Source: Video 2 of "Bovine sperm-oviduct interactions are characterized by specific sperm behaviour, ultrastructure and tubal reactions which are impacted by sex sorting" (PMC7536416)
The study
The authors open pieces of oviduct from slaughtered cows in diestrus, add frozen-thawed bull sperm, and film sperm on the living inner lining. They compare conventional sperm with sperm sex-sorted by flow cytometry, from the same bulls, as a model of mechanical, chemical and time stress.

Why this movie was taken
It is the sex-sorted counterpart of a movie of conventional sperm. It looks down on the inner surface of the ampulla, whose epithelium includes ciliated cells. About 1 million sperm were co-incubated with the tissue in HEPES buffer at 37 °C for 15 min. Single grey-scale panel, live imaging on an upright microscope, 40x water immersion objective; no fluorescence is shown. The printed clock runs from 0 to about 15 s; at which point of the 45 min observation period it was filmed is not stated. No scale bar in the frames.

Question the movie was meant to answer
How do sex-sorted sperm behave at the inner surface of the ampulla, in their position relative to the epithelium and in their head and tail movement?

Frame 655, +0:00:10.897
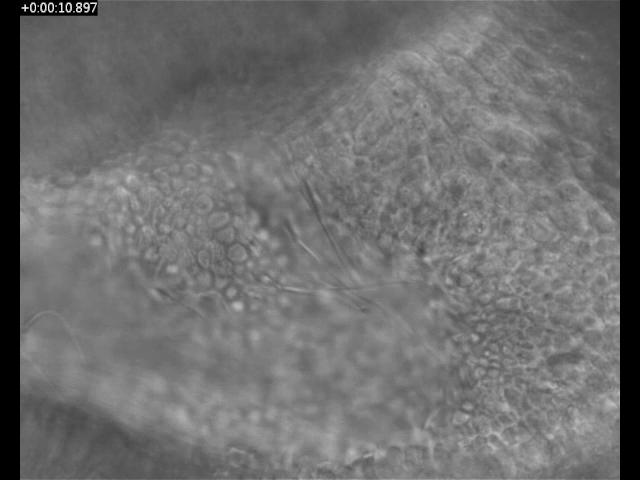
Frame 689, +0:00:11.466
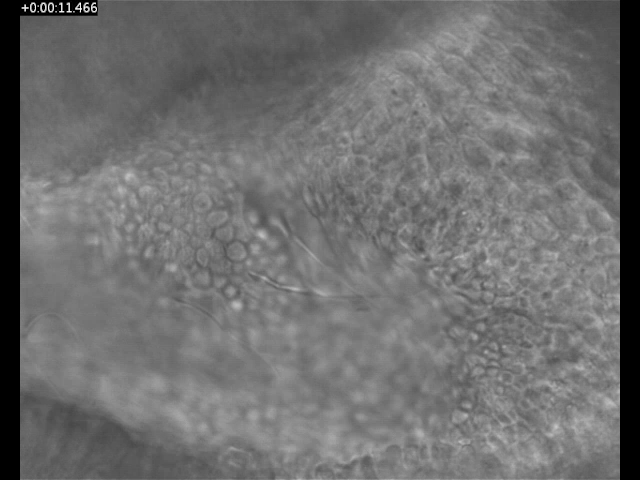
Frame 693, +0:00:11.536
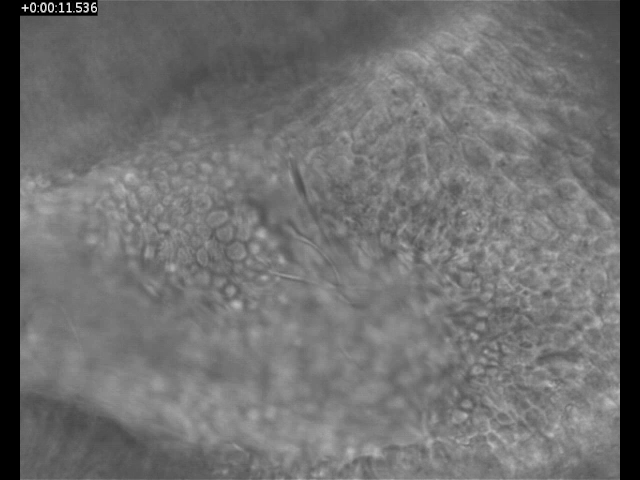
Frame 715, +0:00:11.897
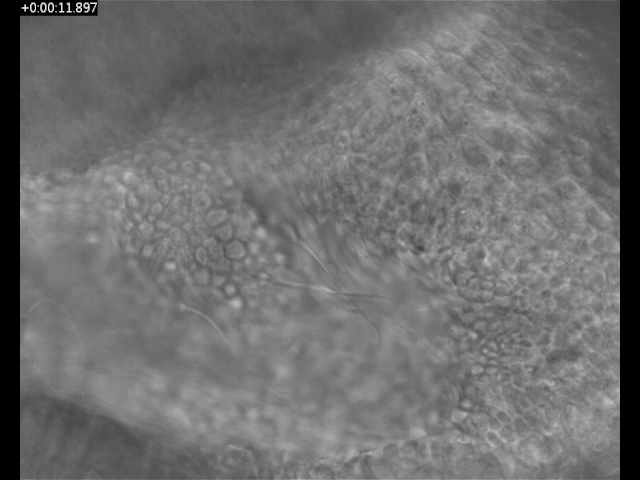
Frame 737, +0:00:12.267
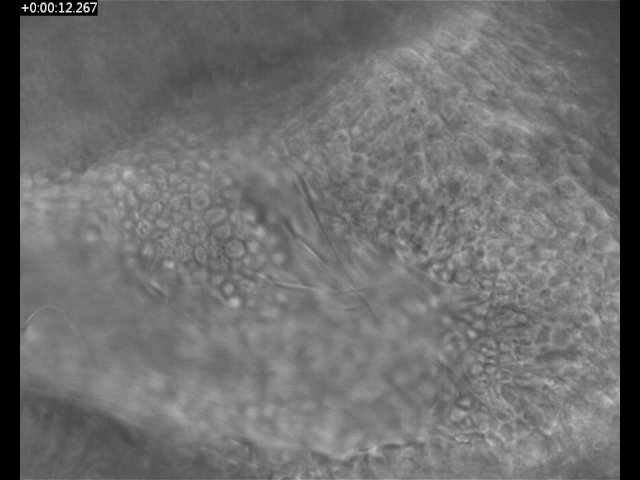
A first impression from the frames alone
The upper furrow head slides by most of its length on every beat and returns, as on a compliant tether. The notes follow one head through a dark edge-on bar higher in the furrow and a paler oval or paired rims lower down, once per beat of about 40 ms. The two views lie about two-thirds of a head length apart, and the head still returns to the same place. A head fixed directly to a cell body should pivot with little sliding. A head tied to ciliary tips could move this way as the cilia bend, so the stroke may read out the stiffness of the bond and its cilia. Part of the apparent slide could be different rims coming into focus as the flat head tilts, and loose wedging is also possible.

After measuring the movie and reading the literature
A held sperm head shuttles on each beat
In a cow oviduct, one sex-sorted bull sperm that stays in one spot appears to slide its whole head back and forth by most of its own length about 25 times a second while turning between flat and edge-on, but the movie does not show what holds it or what drives the motion.

What could not be tested comes first: no cilia are resolved under this head, tail wave and head stroke were not separated, and there is no 3D view or arrested-cilia control. What holds the head and what drives it are therefore open. The movement itself is real in 1 of 3 sperm measured.

Decoded frames are 30-40 ms apart, nearly one beat, so apparent frame order misleads. The printed clock, with its changing steps, resolves this: the upper sperm beats at 25.0-25.8 Hz and its lower neighbour at 21.4-21.9 Hz. Earlier fits with assumed stamps gave 4-5 Hz and were dropped.

After removing tissue drift and averaging by beat phase, the head is face-on at a low position, turns edge-on there, runs up the furrow as a bar of unchanged length, then reappears low. The edge-on shift is 28-29 px in both parts of the movie, 0.8-0.9 of a head length or about 6.5-7 um by the Fig 1b bar. A parallel strip of tissue shows no such motion (R2 0.00-0.02 against 0.78), though the phase was fitted on the head itself. The head holds station for about 380 beats. Tip and base move together, against a pivot or simple tilt. Against a clean slide: the steps are uneven and high and low marks briefly overlap, so focus effects or a second head are not excluded.

The lower neighbour slides less, by eye; the middle one gave nothing usable. Of five other movies opened, two show smaller slides: 12 and 10 px in side view, and a tail-still head riding a visible ciliary tuft. One hyperactive head stays roughly steady. These fit a soft ciliary hold but weaken the claim that stroke reads bond stiffness, since cilia alone can move a head. Published ampulla ciliary rates (17.5-20.1 Hz, SD about 5) overlap those here. Different rates in neighbours and bending tails favour the tail as motor, not decisively.

The source paper circles this sperm as bound to cilia and, in passages read, reports no head stroke. Spring-bond models already predict oscillation of adhered sperm. What is left as new is one measured stroke. High-speed side views with labelled, beating and arrested cilia would decide.

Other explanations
1. Beating cilia carry the head (about 17%). FOR: published bovine ampulla ciliary rates of 17.5-20.1 Hz, SD about 5 (PMC4832340), overlap 21-26 Hz; tail-still heads slide and roll in side view. AGAINST: tails here visibly bend; side-view slides are smaller. Not tested: ciliary rate in this field.
2. Loose wedging or pushing in the furrow without a bond (about 13%). FOR: the heads lie at the edge of one fold. AGAINST: station kept for ~15 s. Not excluded.
3. Out-of-plane pitching and focus change as the main cause (about 11%; some contribution is likely). FOR: top view, contrast changes with phase, uneven steps. AGAINST: tip and base move together without shortening.
4. Two heads alternating in phase (about 8%). FOR: brief overlap of high and low marks. AGAINST: intermediate positions and one rhythm throughout.
5. Aliasing, drift or compression artefact (about 1% for the slide). The control corridor is flat. Peaks at 5.0 and 25.0 Hz in control and middle regions are probably from video compression; the upper rhythm wanders over 25.0-25.8 Hz and touches 25.0 only briefly.

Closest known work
Nearest opened: PMC5134015 (passages), a numerical model of sperm held to a wall by linear-spring head bonds, in which hyperactivated beats give larger oscillations and periodic tugging. Same: beat-driven oscillation on a compliant hold. Differs: simulation, rigid smooth wall, cilia left out.
PMC7536416 (source, opened): same sperm circled as bound; movement classed by eye, no stroke or frequency found.
PMC4832340 (passages): bovine ampulla explants, bound sperm scored motile or immotile, cilia 17.5-20.1 Hz; no head tracking in the passages read.
PMC5680276 (abstract only): human sperm tethered by the head to a surface rotate around the tether point.
PMC9019019 (abstract only): hyperactivation releases pig sperm from fixed glycans.
LEFT AS NEW: a size (0.8-0.9 head length) and rate (about 25 Hz) of head shuttling for one held sperm on living ampulla. The mechanism is not new evidence.

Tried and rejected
Assumed clock stamps: favoured 4.66 Hz or flipped between windows; replaced by stamp classes read from the image. First automatic clock reading mixed up 3 and 9. 43 px per-frame amplitude: tracker bias. Middle sperm: dim, two mixed rhythms, no usable slide. Kymographs for hyperactive sperm 3 (Video 3) and the Video 6 head missed the head and gave no numbers. Video 1: no bound head followed, so sexed versus conventional is untested. Even-numbered frames are not available. Only three literature searches, so absence from print is not established.

